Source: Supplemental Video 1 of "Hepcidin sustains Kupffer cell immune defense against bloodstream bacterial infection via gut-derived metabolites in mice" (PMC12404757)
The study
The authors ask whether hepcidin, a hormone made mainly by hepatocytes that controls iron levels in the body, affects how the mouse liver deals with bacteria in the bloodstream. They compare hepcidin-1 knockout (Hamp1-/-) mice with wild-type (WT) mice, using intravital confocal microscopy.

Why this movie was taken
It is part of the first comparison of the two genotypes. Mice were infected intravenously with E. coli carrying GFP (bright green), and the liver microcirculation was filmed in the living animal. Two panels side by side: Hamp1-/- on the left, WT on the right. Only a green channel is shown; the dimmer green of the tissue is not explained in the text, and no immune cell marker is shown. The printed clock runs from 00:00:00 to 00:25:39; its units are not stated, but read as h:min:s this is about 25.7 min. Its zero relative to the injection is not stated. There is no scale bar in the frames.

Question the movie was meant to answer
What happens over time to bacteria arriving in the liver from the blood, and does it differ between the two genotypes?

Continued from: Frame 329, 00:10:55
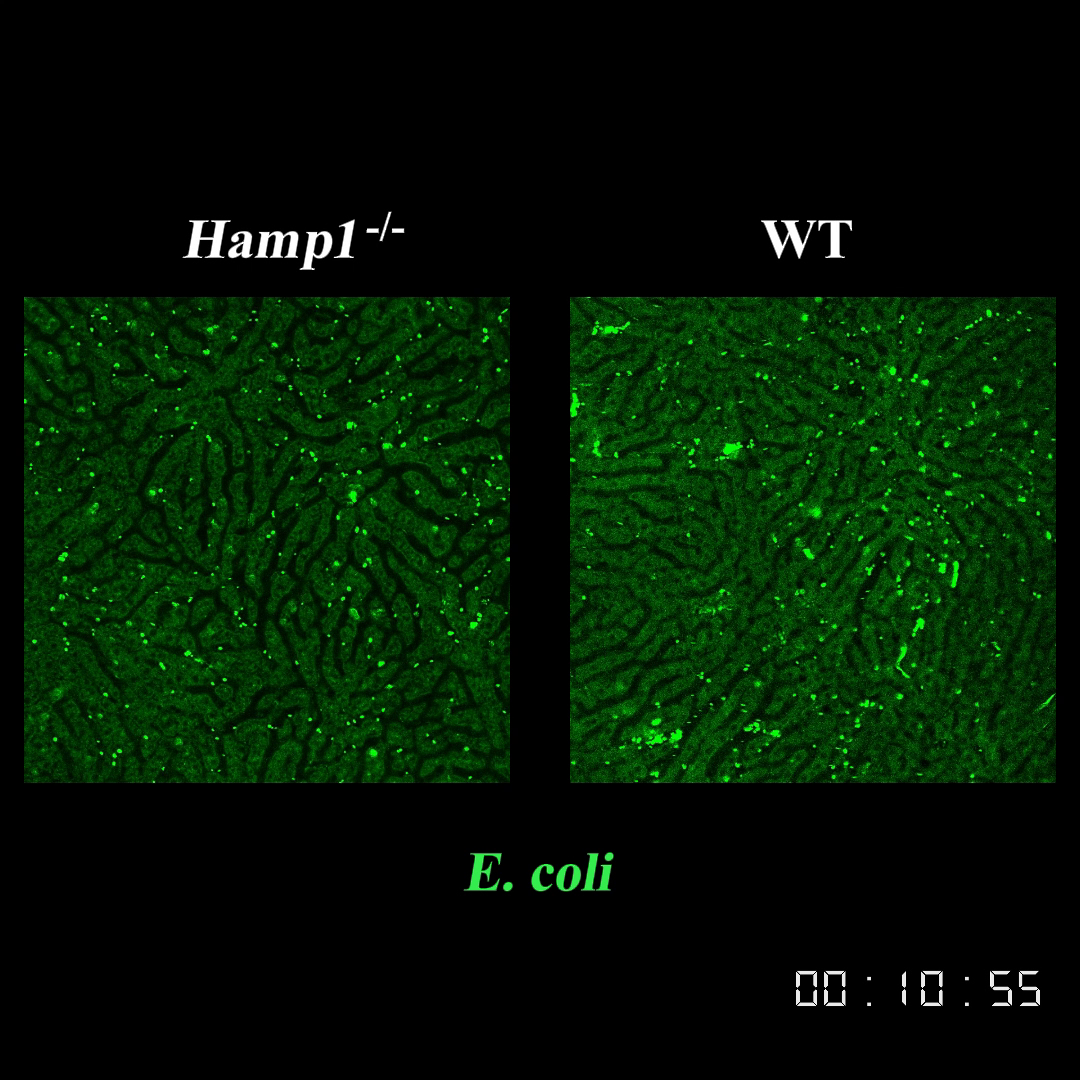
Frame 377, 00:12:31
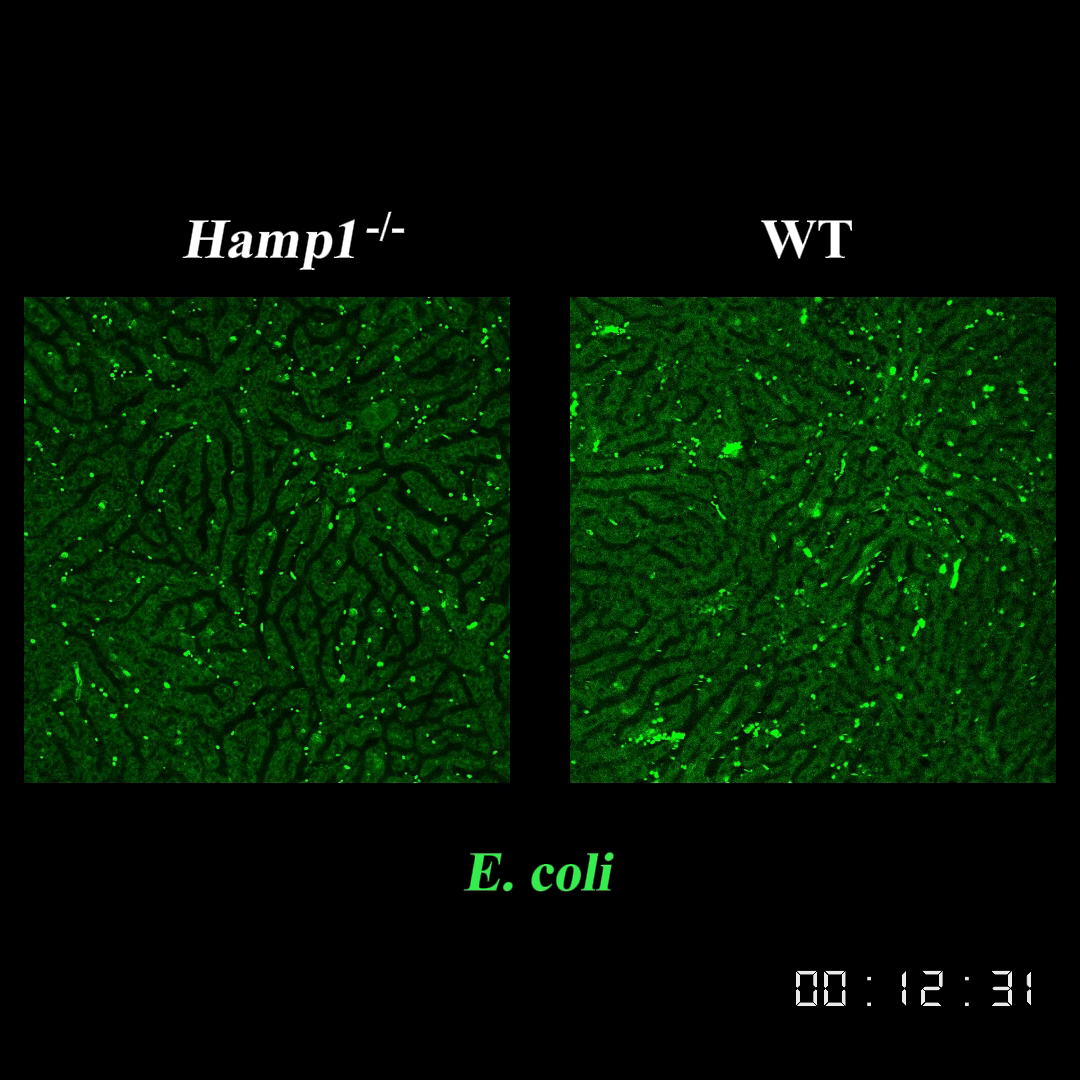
The WT liver goes on holding E. coli at its established sites while blood carries others past them. From 655 to 751 s the upper-left, mid-left, lower-left and right-hand deposits persist, as does the compact body near the right-hand group. Kupffer cells are probably binding these, but total held area has levelled off, so arrivals and losses now roughly balance. The curved streak left undecided at 655 s is gone by 687 s, and a chain along the same sinusoids at 720 s is gone by 735 s, so flow continues. A left-edge group shrinks, and new elongated bodies at 751 s are undecided.

In the Hamp1-/- liver, the site beside the convergence brightens by 672 s, largely empties by 703 s, brightens at 735 s and is only scattered spots by 751 s. Repeated weak attachment fits, though focus shifts may contribute. The right-edge group is compact but clearly smaller than before 588 s, so its partial loss was lasting. The glowing hepatocyte brightens further, to about 1.6 times its neighbours, with both nuclei still dark. Many small bacteria remain in both livers, with no clear killing.

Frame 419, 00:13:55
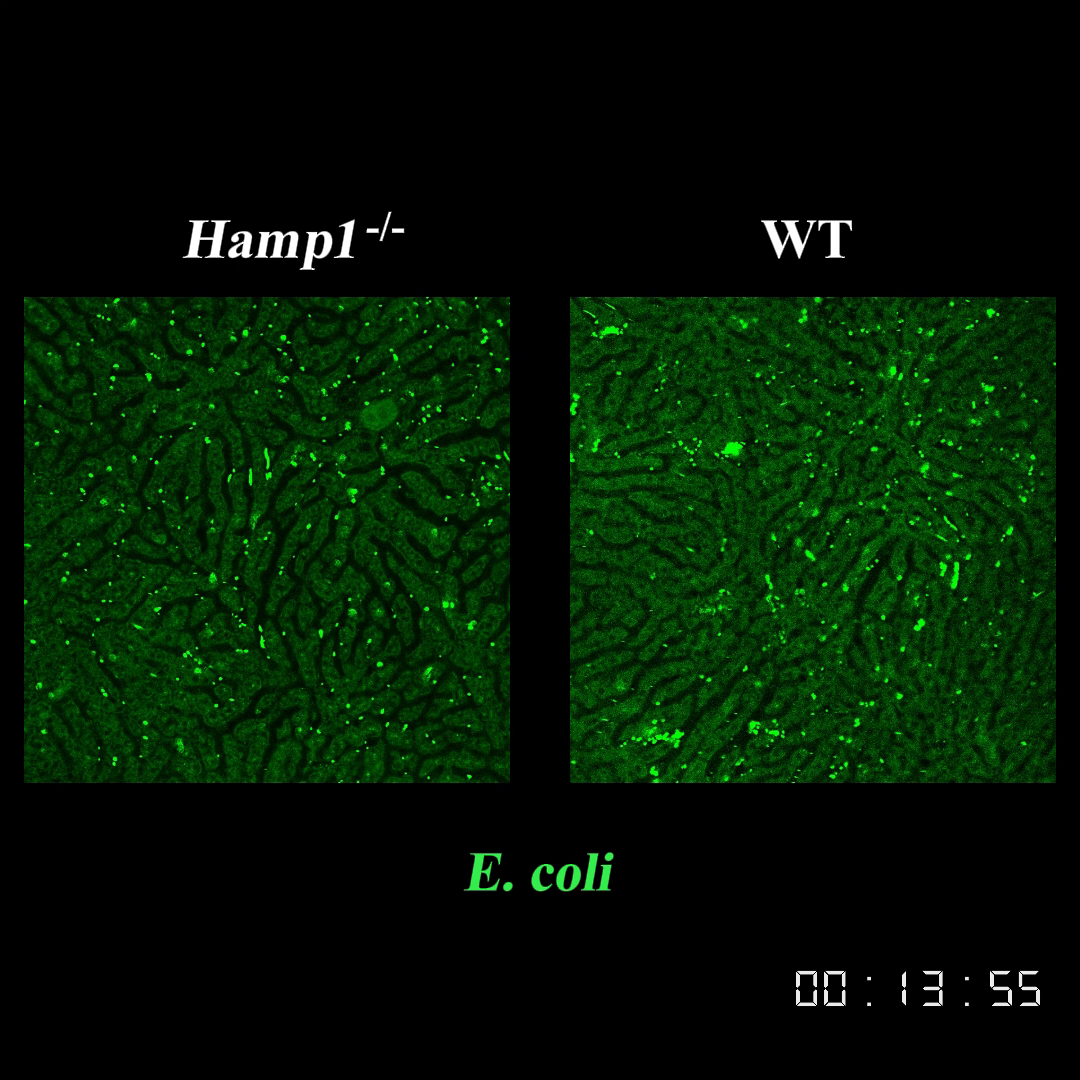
The WT liver keeps its long-held E. coli in place as more pass by, and the Hamp1-/- liver holds a little more than before. In the WT, the upper-left, mid-left, lower-left and right-hand deposits persist from 751 to 835 s, probably on Kupffer cells, while the compact body below the right-hand group begins to shrink. The elongated bodies left undecided at 751 s have mostly gone by 768 s, and a long streak beside the right-hand group at 792 s is gone by 807 s, so flow continues. A loose row beside the mid-left deposit at 835 s may be new capture.

In the Hamp1-/- liver, a small body beside the right-edge group is bright from 792 s and still there at 835 s, and a small core beside the convergence now stays between passing loads. The glowing hepatocyte nearby reaches about 1.8 times its neighbours. It keeps the same outline and two dark nuclei as it brightens, so a change inside the cell is likelier than drift alone. Oxidized mitochondrial flavins would raise green autofluorescence, so metabolic stress is one guess; nothing shows that bacteria cause it. Elongated bodies new in parallel sinusoids at 835 s are undecided. Killing remains unproven.

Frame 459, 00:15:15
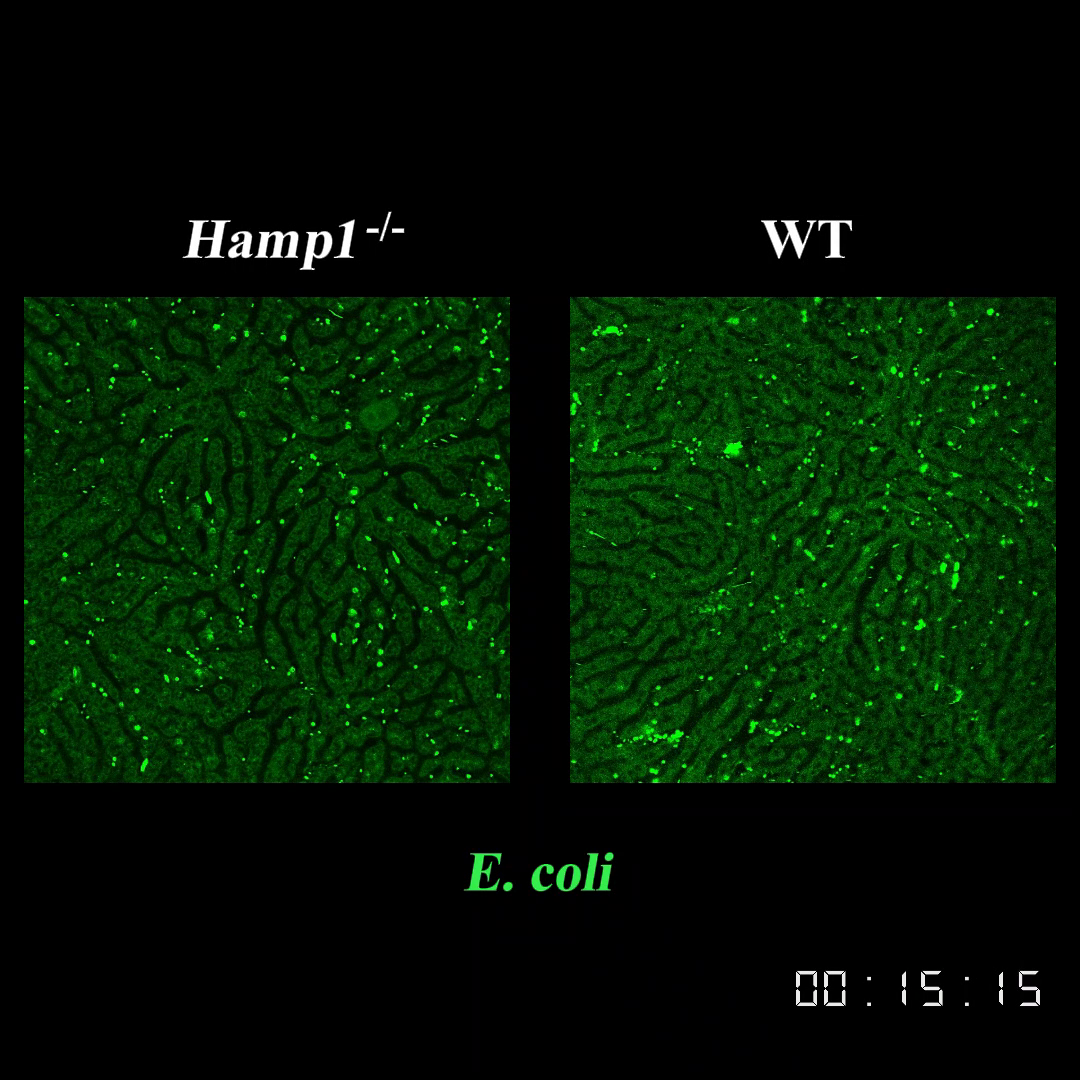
The WT liver keeps its E. coli deposits but has stopped enlarging them, while the Hamp1-/- liver keeps small ones, and blood still moves bacteria through both. In the WT, the upper-left, mid-left and lower-left deposits persist from 835 to 915 s, probably bound by Kupffer cells, but the upper-left and lower-left ones lose about a tenth of their area. Some of the loose row beside the mid-left deposit remains, so a few of those bacteria were probably captured. The right-hand group holds its bulk, and the compact body below it stays reduced. Slow loss could mean release, movement out of focus or fading GFP. Thin streaks new at 915 s are probably in transit.

In the Hamp1-/- liver, the elongated bodies left undecided at 835 s have largely gone by 847 s, and a broad streak in a nearby sinusoid at 888 s is gone by 903 s. Bacteria beside the convergence gather by 903 s and shrink by 915 s around a core that stays, while the glowing hepatocyte nearby keeps its sharp nuclei, which favours weak attachment over focus drift here. That cell passes its brightest, around 850 to 860 s, and starts to dim. The right-edge bodies and small lower-left cluster persist. Neither liver shows clear killing.

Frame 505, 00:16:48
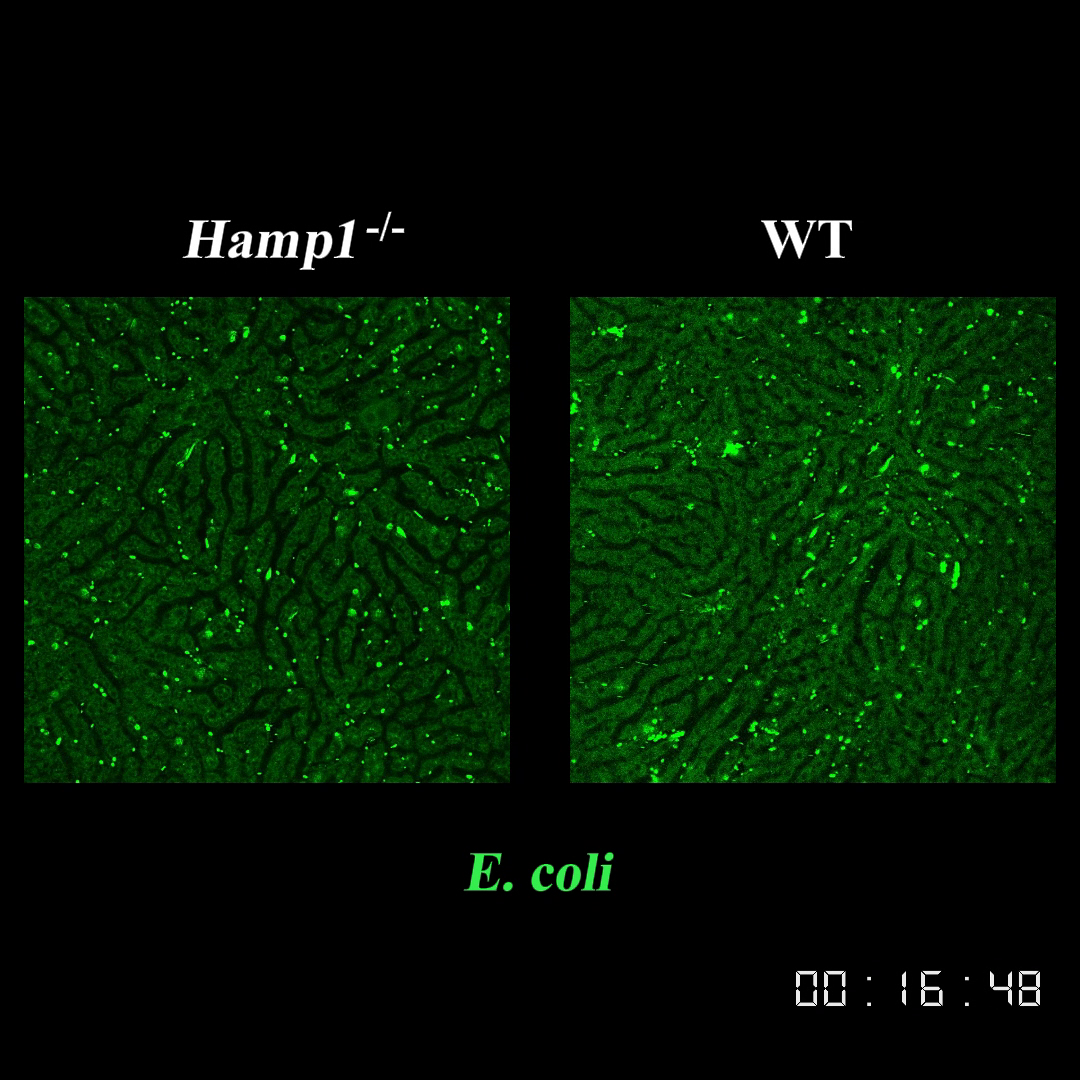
The WT liver keeps most of its captured E. coli through continued flow, and the Hamp1-/- liver holds a small load beside the convergence for longer than at most earlier stops. In the WT, the upper-left, mid-left, lower-left and right-hand deposits persist from 915 to 1008 s, probably bound by Kupffer cells. The compact body below the right-hand group, held since the first minute, loses about half its area and turns hazy. Release, GFP loss after killing or movement out of the plane could each do this, and the movie cannot choose. The thin streaks of 915 s have left, and a curved streak beside the right-hand group at 943 s is gone by 960 s, so these bacteria were in transit. Several elongated bodies in the converging sinusoids at 1008 s are undecided.

In the Hamp1-/- liver, bacteria beside the convergence brighten by 960 s and a compact body remains there to 1008 s, so attachment at this site is not always brief. The right-edge bodies persist. The small lower-left cluster looks sparser at 1008 s; a small depth shift could explain this without detachment or killing. The glowing hepatocyte dims but keeps both nuclei. New elongated bodies are also undecided.

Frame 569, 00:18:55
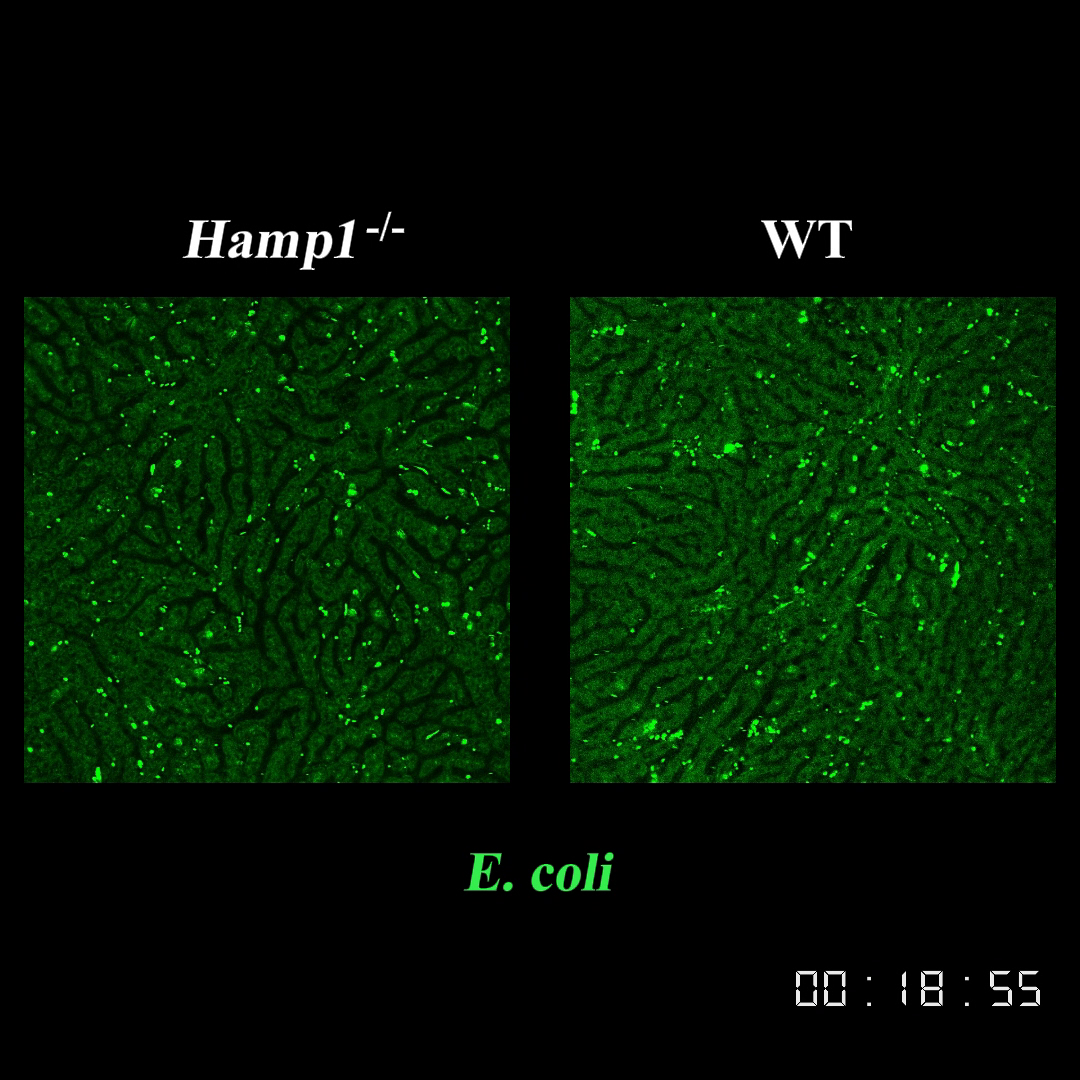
The Hamp1-/- liver holds a core of E. coli beside the convergence while losing what gathers around it. The bright body there persists through continued flow from 1008 to 1111 s, then is smaller and more broken up at 1135 s. A core has stayed since about 750 s, so only the added load turns over, over tens of seconds to about two minutes. A companion movie of this same field with Kupffer cells labelled places the site on a Kupffer cell. The small lower-left cluster is clear again from 1032 s, so its sparser look at 1008 s was probably a depth shift. The right-edge bodies remain. The elongated bodies of 1008 s have mostly gone by 1032 s, and new ones at 1135 s are undecided.

In the WT, the upper-left, mid-left, lower-left and right-hand deposits persist, while the elongated bodies in the converging sinusoids are gone by 1032 s, confirming transit. By 1135 s the first three are a fifth to a third below their largest size, a slow decline rather than a one-frame change; partial release, a focus shift or GFP loss are all possible. New small captures offset these losses, so the total held area stays level. Killing remains unproven.

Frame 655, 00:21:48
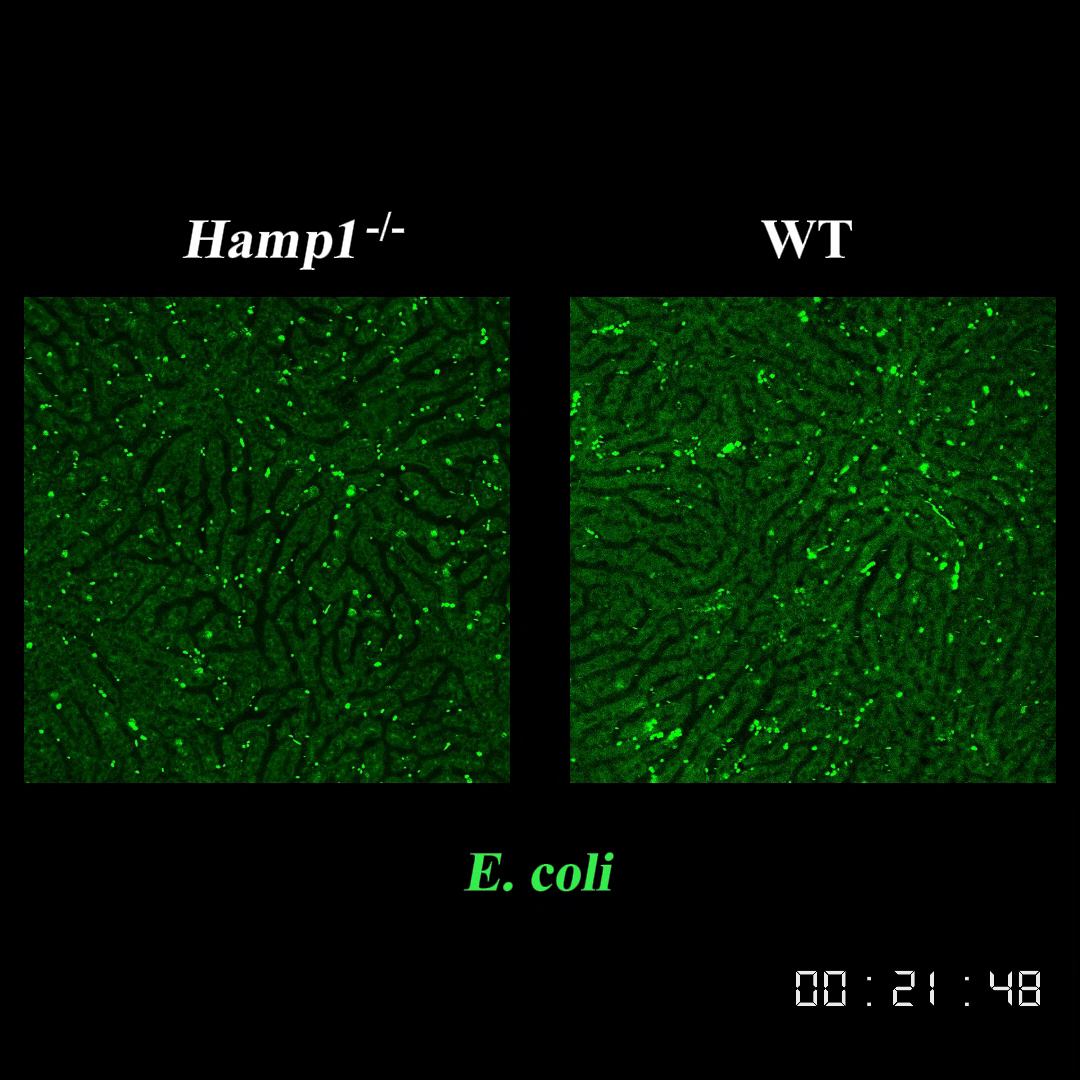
The WT liver is keeping large E. coli deposits that are past their greatest size, while the Hamp1-/- liver is holding bacteria as single cells and small clusters. In the WT, the upper-left, mid-left, lower-left and right-hand deposits persist from 1135 to 1308 s, probably bound by Kupffer cells. The first three change little now but do not regain the area they had at about 10 to 12 min, so the earlier loss was lasting. About 210 bodies hold still and fewer than 60 move, half as many as at 3 min. A long curved streak above the right-hand group at 1308 s is probably in transit.

In the Hamp1-/- liver, the elongated bodies of 1135 s are mostly gone by 1164 s. The body beside the convergence stays throughout, enlarges around 1248 s and then shrinks, as if a firmly bound core briefly gains loosely held bacteria. A short row of spots near mid-field, the lower-left cluster and the right-edge bodies also stay. Nearly 170 bodies now hold still there, but with little more than half the WT area, and about 130 still move. The clearer contrast is therefore deposit size and the share still in the blood. Killing remains unproven.

